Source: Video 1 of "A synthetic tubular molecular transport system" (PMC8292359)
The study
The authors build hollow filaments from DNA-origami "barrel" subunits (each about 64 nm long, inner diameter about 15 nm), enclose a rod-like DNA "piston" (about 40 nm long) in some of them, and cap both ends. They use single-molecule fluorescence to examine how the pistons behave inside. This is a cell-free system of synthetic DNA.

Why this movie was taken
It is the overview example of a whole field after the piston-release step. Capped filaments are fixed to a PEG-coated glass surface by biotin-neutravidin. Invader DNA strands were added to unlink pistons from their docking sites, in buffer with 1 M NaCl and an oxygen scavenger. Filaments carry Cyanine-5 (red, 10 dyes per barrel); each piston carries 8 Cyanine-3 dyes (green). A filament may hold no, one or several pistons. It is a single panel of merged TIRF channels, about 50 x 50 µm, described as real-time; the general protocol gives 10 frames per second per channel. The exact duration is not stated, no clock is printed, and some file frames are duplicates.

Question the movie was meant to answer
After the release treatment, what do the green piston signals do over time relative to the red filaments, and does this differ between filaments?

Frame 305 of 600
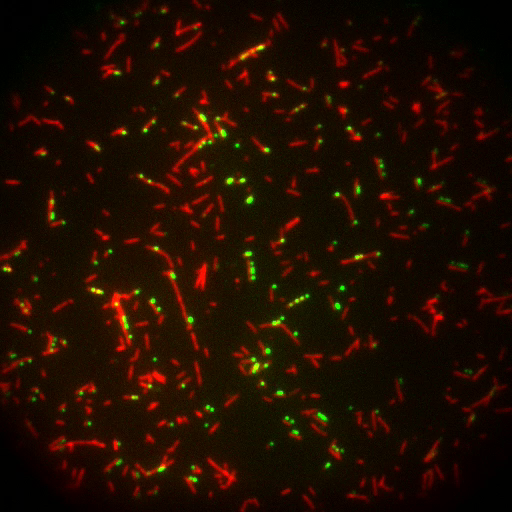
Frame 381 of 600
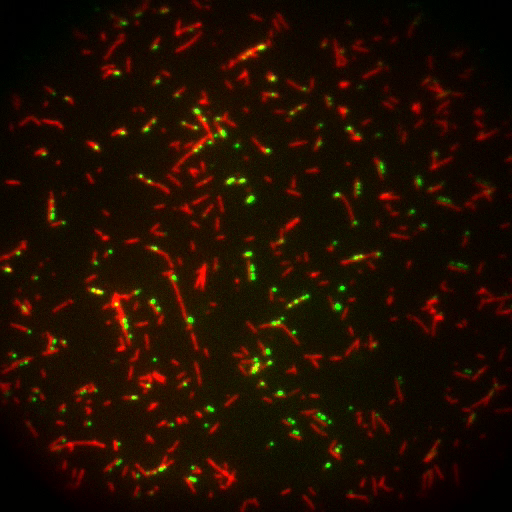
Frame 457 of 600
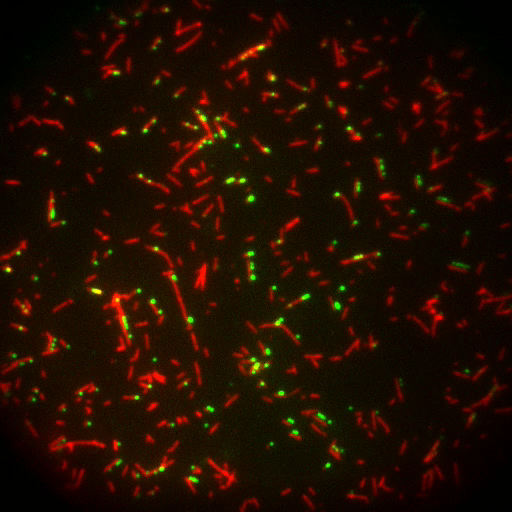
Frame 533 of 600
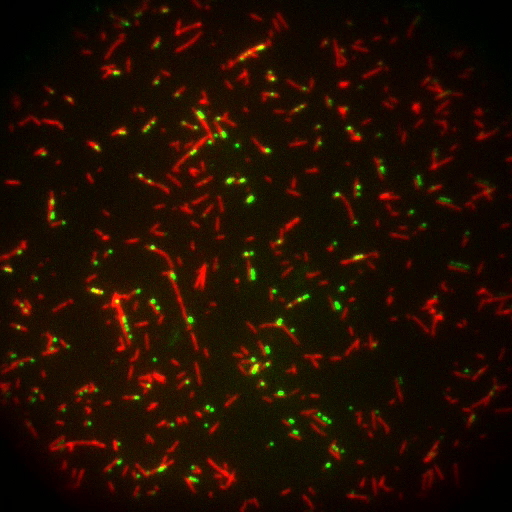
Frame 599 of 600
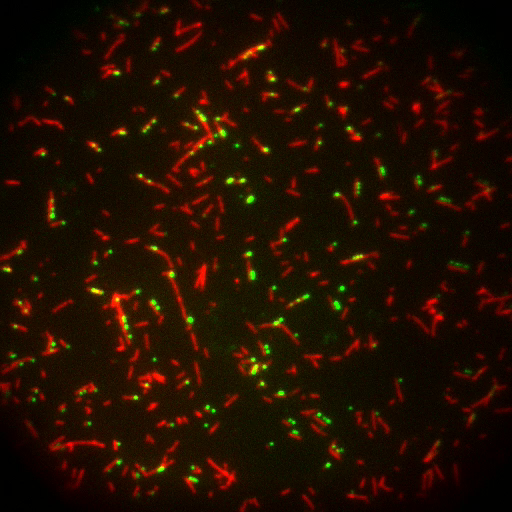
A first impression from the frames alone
One piston hops between two recurring rest sites about 1.1 µm apart instead of diffusing smoothly. Seen: the arm piston returns to the same outer position (for example frames 308-359, and again near 479-513) and to the same inner turning point (near 530 and 581). It rests there for about 20-30 frames and crosses between them much faster. Known: a rod diffusing in a uniform bore should have no preferred interior positions, apart from time spent against barriers. Inference: the bore has local traps such as a misfit barrel joint, an unblocked docking strand that rebinds weakly, or a defect. Rebinding is appealing because docking sites are part of the design and a short residual pairing could give reversible pauses.

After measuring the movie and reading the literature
DNA piston keeps stopping at the same places
A DNA rod sliding inside a DNA tube keeps stopping at the same places, spaced in this tube by multiples of one 64-nanometre building block; the source paper already reports both the repeated stops and that spacing.

The DNA rod in the lower-right arm really does stop at recurring places. Tracked in all 600 frames, it rests at an outer site four times and an inner site five times, each set agreeing within about 10 nm, 1.1 µm apart. The two-site picture is too simple. There are nine rest positions, and the three busiest hold a third of the time. The frames given for the inner site, 530 and 581, mostly miss it, and no unbroken rest exceeds 15 frames.

The spacing suggests a cause. With the 104 nm pixel of the sister movies, all nine sites fit a 64.0 nm comb, the length of one barrel. Drift is small and no frames are duplicated. But the result has limits. It drops to p=0.051 when shorter rests are included. A second filament supports it under one threshold, a third is only suggestive, and none of the four other movies shows it. Those movies have fast or several pistons, and two were decoded at every tenth frame, so their silence means little. This movie's pixel size is also assumed.

What does repeat is the plain fact of fixed preferred places: five of five single-piston filaments favour the same positions in both halves of the record. Among movies with several pistons, Supplementary Video 3 does and Supplementary Video 2 does not.

So the reader's 'local traps' stands, and the cause is untested. Re-pairing with docking strands looks less likely, because invaders cover the piston's own docking sequences and remain in the buffer. The authors suggest the docking depression in each barrel, or angled joints and single-stranded sites. Depressions and joints both repeat once per barrel, and no movie removes either.

The paper already reports the result. It describes pistons stuck at conserved sites, shows plateaus and energy profiles in Fig. 4, and finds 64 nm periodicity over 128 particles in Fig. 5d. Seven supplementary pages I viewed show many traces stepping between recurring levels.

Little is left as new. In this one arm, 14 of 21 long stays fall on three rungs, more clustered than chance (p=0.004), but stricter counts give 0.05 to 0.07. That hints that strong roadblocks are deeper rungs of the same ladder, where the authors simulated equal depths within a run. One piston for one minute cannot establish it. Long tracks built from barrels without the docking depression would.

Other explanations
1. Smooth confined diffusion plus localisation error. For: number of rests fits one of two nulls. Against: split-half correlation 0.58 against a shifted maximum of 0.25, comb. <2%.
2. Drift, pixel locking, repeated frames. Against: checks. <2%.
3. Rebinding to a docking strand (first reader's favourite). For: a docking site recurs in each barrel. Against: invaders bind the piston's own strands and stay at 1 µM. Not tested; brief residual pairing cannot be excluded. About 15%.
4. Barrel joints, angled connections or single-stranded defects. For: named by the authors; joints share the 64 nm period. Not separable from the depression here. About 28%.
5. Just two isolated defects. Against: 9 rest sites. <3%.
6. Chance comb. For: weakens with the 3-frame threshold, and 1.6 µm holds many candidate sites. Against: p<0.0005 at 5 frames, and the paper's 128-particle periodicity. About 8%.
7. Another piston blocking. Only one green track is seen in the arm; neighbours near the junction might limit the inner range but not the interior stops. <3%.

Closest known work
PMC8292359 (source, opened): same system and same finding, conserved stuck sites and 64 nm periodicity. Left over: only a rung-by-rung map of one arm.
PMC4980458 (opened, passages): DNA-origami rotaxane rings at discrete positions in TEM, attachment staples suggested as a steric barrier; no real-time diffusion, no barrel period.
PMC8429550 (opened, passages): highlight of the source; no trap data in the passages read.
Other hits in three searches were seen only as titles and openings.

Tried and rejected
64 nm comb elsewhere, scan p: filament n 0.40 (all points) and 0.06 (rests of 5 frames or more); q 0.12 and 0.003; SV4 1.0, SV5 0.98, SV2 0.98, SV3 1.0 (all points). So it is not general in my data. SV2 conserved positions: failed. Rest count as a test: depends on the step size. Two-site switching: rejected, three busiest sites hold a third of the time. Unequal rung depth: borderline. Other long filaments in the main movie: mostly several pistons in the kymographs, not used.

